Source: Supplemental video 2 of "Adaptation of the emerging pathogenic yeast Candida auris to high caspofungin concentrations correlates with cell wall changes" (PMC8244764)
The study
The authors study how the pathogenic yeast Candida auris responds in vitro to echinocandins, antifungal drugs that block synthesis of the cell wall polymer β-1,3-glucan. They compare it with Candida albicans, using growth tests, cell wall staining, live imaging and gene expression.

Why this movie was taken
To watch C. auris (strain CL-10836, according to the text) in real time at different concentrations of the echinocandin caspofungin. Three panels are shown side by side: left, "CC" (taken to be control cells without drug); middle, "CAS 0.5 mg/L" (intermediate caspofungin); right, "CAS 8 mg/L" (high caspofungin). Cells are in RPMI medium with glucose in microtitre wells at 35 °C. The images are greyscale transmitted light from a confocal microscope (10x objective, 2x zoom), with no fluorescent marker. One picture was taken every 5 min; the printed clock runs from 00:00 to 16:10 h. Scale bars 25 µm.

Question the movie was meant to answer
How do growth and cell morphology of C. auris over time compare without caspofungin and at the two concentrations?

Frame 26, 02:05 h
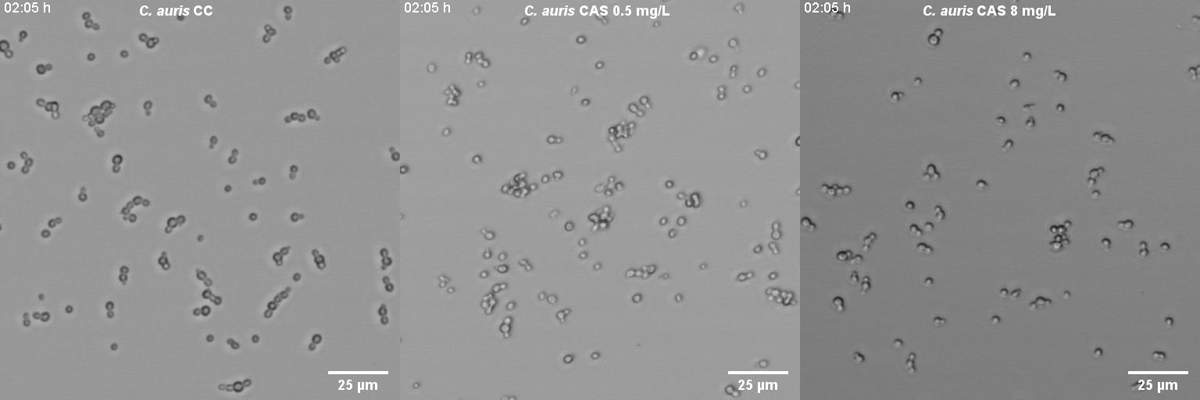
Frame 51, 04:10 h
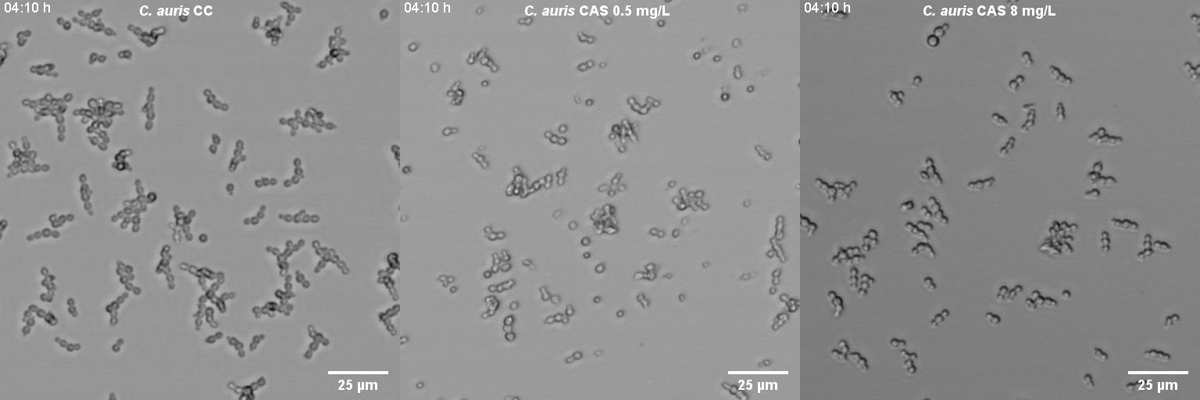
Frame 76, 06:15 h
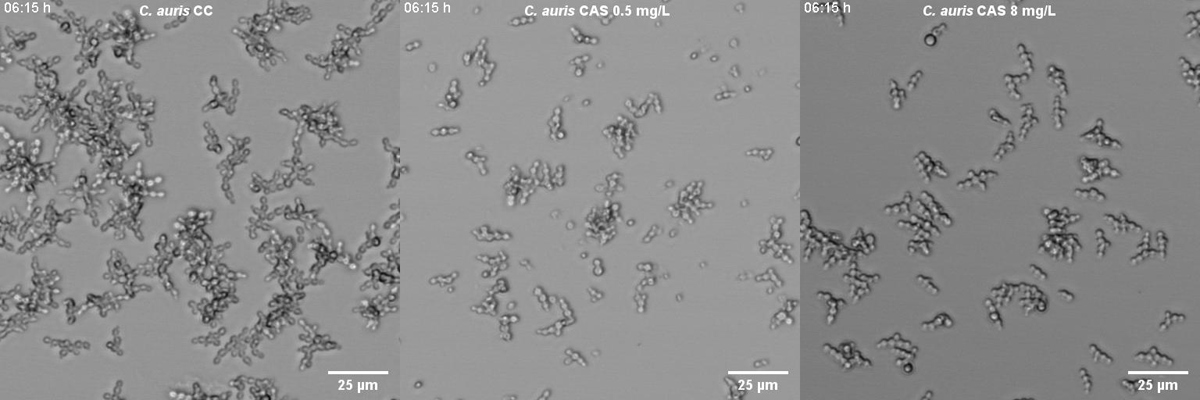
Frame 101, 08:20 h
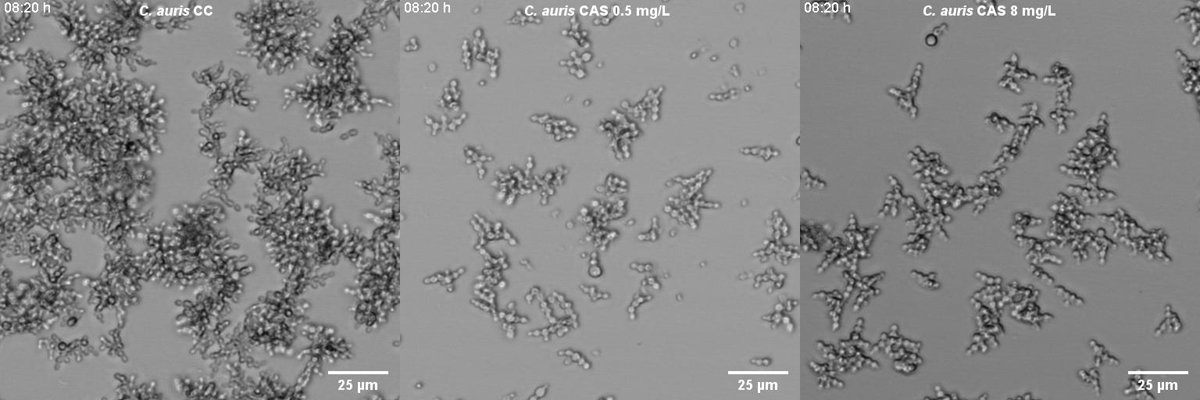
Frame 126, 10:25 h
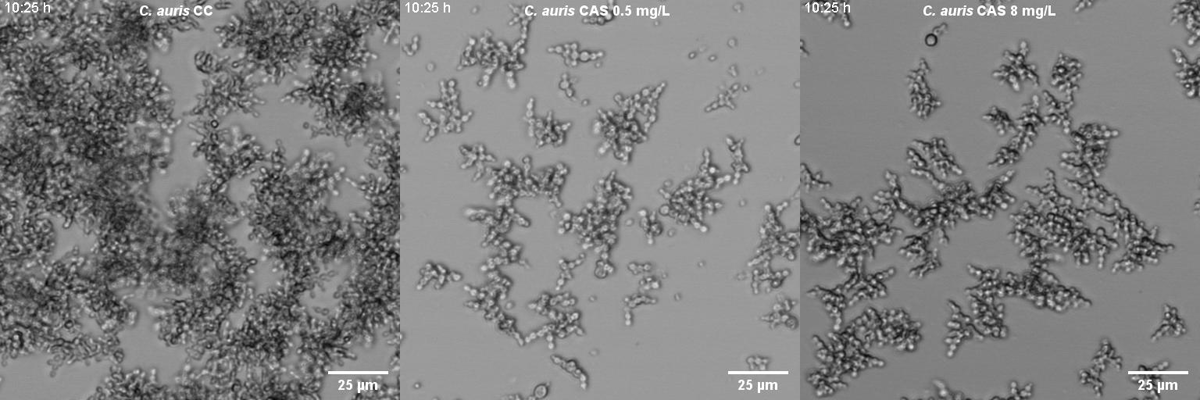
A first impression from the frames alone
A cell swells for hours while carrying daughters, then fails in one 5 min step. The cell widens from about 5.4 to 7.9 µm with a short chain attached, then loses contrast between 08:25 and 08:30 with faint specks beside it, while neighbours continue budding. This fits slow stretching of a weakened wall followed by sudden rupture, a time course unlike the early collapses, which occur without obvious prior swelling. Two modes of failure may therefore exist: early brittle failure, perhaps at a bud or septum, and late isotropic expansion. Comparable swelling was not evident at 8 mg/L.

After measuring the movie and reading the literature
Drug-treated yeast cell balloons, then suddenly fades
In an intermediate dose of the wall-targeting drug caspofungin, one Candida auris cell slowly widened about 1.5-fold over four hours while attached to its offspring, then lost 40% of its optical contrast within one 5-minute step; of four enlarged cells followed, it is the only one that clearly failed this way, and two were still budding.

Caspofungin blocks β-1,3-glucan, the polymer that lets a yeast wall resist turgor. No viability dye, wall stain or osmotic test exists for this movie, so rupture and wall weakness are inferred. What can be tested is whether one Candida auris cell at 0.5 mg/L widens for hours, fails in one step, and does so unlike earlier deaths.

The first two hold for the named cell. Its dark ring goes from 3.3 to 5.4 µm between about 4 h and 8:25, with small dips on the way, and its outer edge from 4.5 to about 6.5 µm. The reader's sizes are about 20% high; the ratio agrees. It makes one daughter, which buds, while no second bud is seen on the mother. At frame 103 its local contrast falls 40%, while five neighbours barely change, and its outline stays about the same width. Focus and drift are poor explanations. The specks were not confirmed numerically.

The generalisation is weak. Four enlarged cells were followed. One shows the full sequence. A second swelled from about 3.3 to 5.8 µm, then shrank to 5.3 µm in one step with a darkened, patchy interior but a strong outline. Two were still budding at frame 130. Swelling does not commit a cell to prompt failure.

Nine early collapses were inspected and six gave diameters: three stayed flat and three small cells widened 8-17% first, within normal size. Two flat cells have only about an hour of baseline. This allows two modes but fits a single process in which longer-lived cells stretch more. Three early cells and the second late cell shrank at failure; the named cell did not. At 8 mg/L none of five large candidates ballooned, but a size census did not separate the doses and was confounded by crowding. There is no second C. auris movie.

The paper reports 'exploded' cells at this dose and no significant volume rise in C. auris (Figure 5a). Figure 7 ends at 6 h; Figure 3e contains a few large cells. In fission yeast, sublethal caspofungin gives early death and later swelling, most swollen cells being alive at 3 h. What remains new is one measured C. auris cell followed from swelling to abrupt failure.

Conclusion: a real, mostly expected event. Two modes remain a hypothesis. A viability dye, a wall stain and osmotic support at higher magnification would decide it.

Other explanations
1. One continuous failure process, with longer-lived cells stretching more: 0.5. For: 3 of 6 early cells widen before failing. Against: 3 of 6 do not; no early cell left the normal size range.
2. Two distinct modes, as the reader proposed: 0.2. For: flat early cells against 1.6-1.7-fold widening in two late cells. Against: one clear late failure, and the counts above.
3. Ordinary enlargement of a delayed mother or its vacuole, with death incidental: 0.25. For: two enlarged cells were still budding. Against: drug-free cells before crowding reach at most 3.3-3.8 µm in the census (f20-60).
4. Mechanical pull when the chain met the central cluster: 0.15. For: contact at about f99-102 and the neck cell shifts at f103. Cannot be excluded with one case.
5. Focus or flattening: 0.1. Against: stable neighbours, unchanged outline at failure. No z-stack.
6. Reversible loss of refractivity without death: 0.1. For: dark outline returns later. Against: overlying cells explain it.
These are not mutually exclusive and need not sum to one.

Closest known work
Nearest: PMC8706178 (opened). Fission yeast time-lapse: sublethal caspofungin causes early death at cell separation and, from about 1.5 h, progressive swelling of the growing pole into drumstick-like cells, most alive at 3 h. Same: early death and later swelling coexist, swollen cells can survive. Differs: species, polar rather than round swelling, no late failure followed. Left as new: one measured C. auris cell followed from swelling to abrupt failure.
PMC8244764 (source; opened): exploded cells at 0.5 mg/L, swollen C. albicans, no mean volume rise in C. auris.
PMC12884456 (opened): C. albicans and A. fumigatus hyphae lyse under caspofungin; hyphae, not budding yeast.
PMC12802179 (opened): biphasic killing of C. glabrata by micafungin, by colony counts; no morphology of dying cells in the passages read.
PMC2271054 (opened), PMC6195761 (opened), PMC12238410 (opened): cell wall responses to glucan inhibition; no comparable event in the passages read.

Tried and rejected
Automatic ring trackers locked on wrong objects (in a check the target at f84-96, the bottom cell after f125 and the 8 mg/L mother) and were replaced by; the target contrast values of a check at f102-103 are no longer relied on. A first collapse search mostly found moving clusters. The isolated-cell search gave 3 hits in control, 17 at 0.5 and 1 at 8 mg/L; the control hits show it has false positives, so no rate is drawn.
Against the reading: the size census does not separate the doses. Objects of at least 4.6 µm at f100 and f102 number 6 and 4 in control, 1 and 3 at 0.5, 1 and 1 at 8 mg/L. Crowding contaminates it: the target, a known case, was found at f100 and f102 but missed at f90, and the 8 mg/L hits inspected were junctions in chains or clusters. The large control hits were not inspected. No dose claim is made.
At failure three early cells shrank about 11-18% and the second late cell about 9%, whereas the target kept its width; the target's SD drop (40%) is smaller than in several early failures. A dark arrested mother at 8 mg/L (near x 930, y 40) stays 3.8-4.2 µm.

